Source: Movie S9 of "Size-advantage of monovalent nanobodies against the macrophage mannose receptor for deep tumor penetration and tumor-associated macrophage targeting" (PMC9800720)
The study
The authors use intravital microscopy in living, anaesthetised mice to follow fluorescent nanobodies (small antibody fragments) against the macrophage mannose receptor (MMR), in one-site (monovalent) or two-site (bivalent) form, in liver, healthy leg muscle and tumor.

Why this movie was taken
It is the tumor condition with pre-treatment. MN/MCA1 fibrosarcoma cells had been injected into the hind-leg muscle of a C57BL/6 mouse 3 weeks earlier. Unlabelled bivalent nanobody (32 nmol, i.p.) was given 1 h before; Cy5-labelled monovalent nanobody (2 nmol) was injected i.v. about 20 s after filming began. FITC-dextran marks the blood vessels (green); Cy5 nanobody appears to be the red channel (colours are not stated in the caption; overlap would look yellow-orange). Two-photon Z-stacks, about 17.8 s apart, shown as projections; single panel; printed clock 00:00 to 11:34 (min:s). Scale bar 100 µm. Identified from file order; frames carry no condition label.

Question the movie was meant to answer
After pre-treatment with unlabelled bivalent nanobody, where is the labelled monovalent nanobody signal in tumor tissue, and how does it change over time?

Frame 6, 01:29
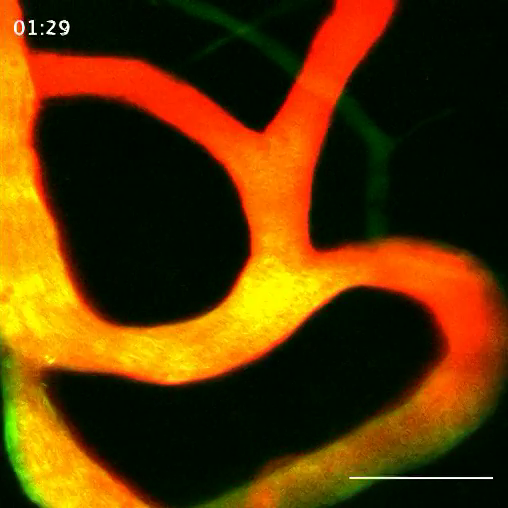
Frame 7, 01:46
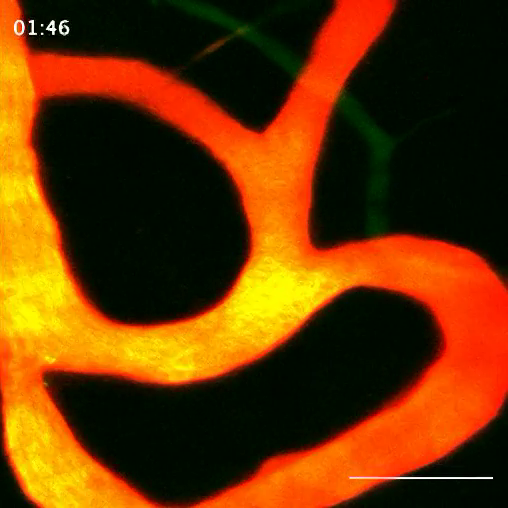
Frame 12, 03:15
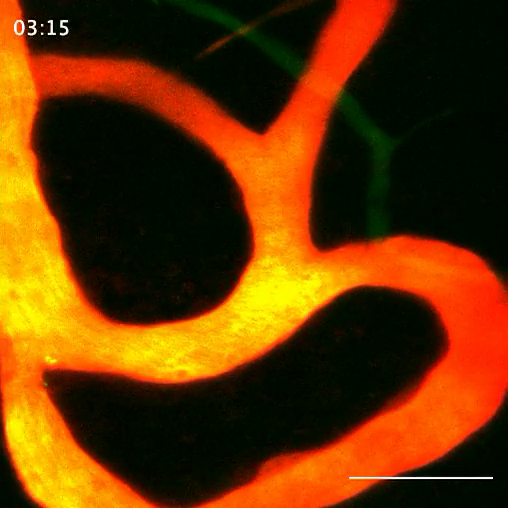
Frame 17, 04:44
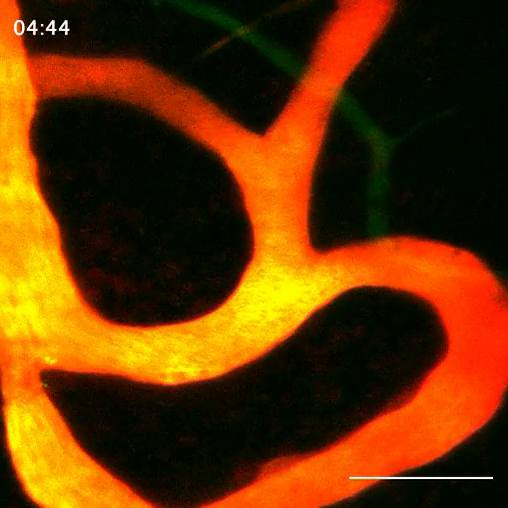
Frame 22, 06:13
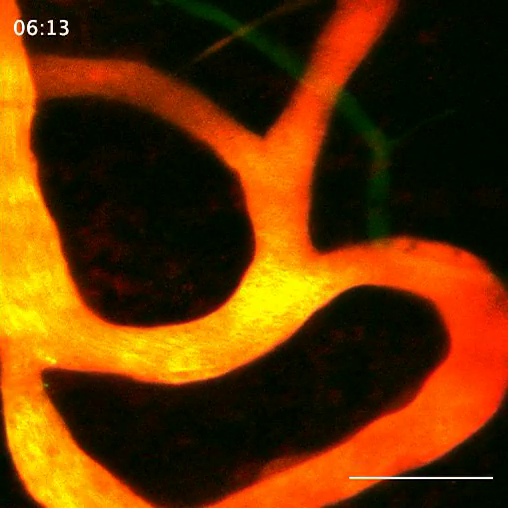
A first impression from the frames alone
A dextran-filled forked channel excludes the nanobody for about ten minutes although a crossing capillary fills. Seen: dextran marks this structure from the start and its pattern changes little, yet it gains little luminal Cy5 while neighbouring trunks and a fine capillary carry it. Inference: a channel filled earlier with dextran and then nearly stalled would do this; so would an initial lymphatic that had collected leaked dextran, or an autofluorescent fibre. A stalled segment would mark tumor tissue that a small tracer cannot reach by flow.

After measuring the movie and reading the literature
Green side channel stays free of injected nanobody
In this mouse tumor, one thin forked green channel showed no blood-like filling with injected nanobody for ten minutes although nearby vessels filled at once; a blood vessel cut off from flow is the likeliest but unproven reason.

One caution first: flow, depth and vessel identity cannot be tested from this projection, so what follows is a firm observation with an unproven cause.

The observation is real, for one channel in one field. A forked green tube crosses the upper right trunk and meets the edge of the lower loop. When Cy5 nanobody floods the field, the tube reads 0.4-0.6 of 255 in red, no more than before, while a trunk of similar green brightness saturates and a fine crossing capillary reaches 106. Depth or dimness alone cannot explain that. The paper's colour scale is clipped, so traces could be hidden, but blood-level nanobody could not.

Red over the tube rises later, to 29 against 12 in background. Most is one irregular patch with arms at the elbow, resembling labelled cells nearby. The projection cannot prove that it lies outside the lumen.

I favour, at about 45%, a microvessel segment that received dextran earlier (2000 kDa) and was out of circulation when nanobody came. The one clear repeat among five other movies is S7, a tumor without pre-treatment, so pre-treatment is not required. There a green tube misses the bolus, and a cell-sized dark gap moves about 94 pixels along it and then stops until the end. That suggests a fluid lumen, but movement also argues against complete stasis, and a lone slow cell would suit a lymphatic. Some red then appears in the S7 tube, strongest at the trunk end, as slow entry would give.

In the main movie such entry is barely present: next to the loop the tube reads 15.0 against 9.4 in tissue at the end, and less than tissue further up. With an open mouth, diffusion should have carried nanobody farther (inference, not simulated). The tube may be plugged there or merely pass over or under the loop. An autofluorescent fibre (22%) and a lymphatic (20%) remain open. Green texture could not judge flow.

The third tumor movie, S8, has no clear lasting case, and the muscle movies only small stretches or none; I claim nothing about tumor as against muscle.

The paper's Fig. 4A displays the tube without comment; the passages read do not mention unfilled vessels. Figs 1, 2, 5 and 6 were not viewed. The nearest opened paper, PMC2033749, used sequential dyes but found no more mismatch than with simultaneous dyes. Flow fluctuation and non-functional tumor vessels are established. What is left is one live example of a familiar kind. Raw Z-stacks, pre-dextran frames, line scans, and CD31 with LYVE-1 staining would decide it.

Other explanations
1. Autofluorescent or otherwise green structure (nerve, fibre) without dextran, about 22%. For: steady green, very thin twig, no bolus, no pre-dextran frame; speckled green matter exists in S7/S8. Against: blood-like brightness and tube shape. SHG bleed is unlikely at 820 nm (about 410 nm; inference). Not testable here.
2. Lymphatic holding dextran, about 20%. For: no bolus; the lone slow cell in S7 fits. Against: 2000 kDa dextran with no visible green haze; mid limb and lower stem mostly stay at or below tissue red. Not testable without a label.
3. Very slow flow or remote pre-bolus supply, about 8%. For: the S7 gap moves. Against: outflow fast enough to hold back diffusion would need a long Cy5-free feed (inference).
4. Depth, display or projection artefact, about 5%. Against: equally dim trunk and capillary turn strongly red. The display floor could hide faint Cy5.

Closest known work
Nearest: PMC2033749 (opened): two perfusion dyes 20 min apart in melanoma xenografts; vessels stained only by the first are read as closed in between. Same logic. Differs: histology, and sequential mismatch was not higher than the 1.5-3% with simultaneous dyes, so mismatch alone was not evidence of closure there; this counts against a confident closure reading here.
PMC2033835 (opened): laser Doppler in sarcoma F and carcinoma NT; red-cell flux fluctuates; mentions 2-6% dye mismatch as unpublished. Not single-vessel imaging.
PMC4757793 (opened): human melanoma, 49±7% of vessels without flow or fluorescein. One tracer, no earlier tracer inside.
PMC8426228 (opened): first-pass tumor vessel imaging; no such channel in passages read.
PMC2247238 (search result only): the Hoechst/DiOC7(3) pair.
Left as new: only a live single-channel example with dextran and a nanobody.

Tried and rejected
Stasis from green texture persistence: perfused trunk scores as high, so the measure is blind.
Registering on the large vessels over-corrected the channel by several px; replaced by local registration with shifts below 0.5 px.
Reading the rise in core red as uniform slow filling: mostly one elbow patch.
'Elbow cell labels first': R>3 at frame 11, other distant cells 13-16, but it is among the brightest; half-times 23 versus 25-26, so not claimed.
First S7 kymograph lost the tube through vertical drift of up to 8 px; redone with ridge tracking. S7 tube green also falls (for example 103 -> 63), from bleaching, focus or washout, unresolved.
'No red gradient at all' at the S9 stem base: withdrawn, a small late excess exists in the first bin.
Unfilled-area fractions (S9 4.6%, S7 6.3%, S8 2.6%, S4 0%, S5 0.5%, S6 0.8%) include scale bar pixels, speckle and motion, one field per movie; no tumor-versus-muscle claim.

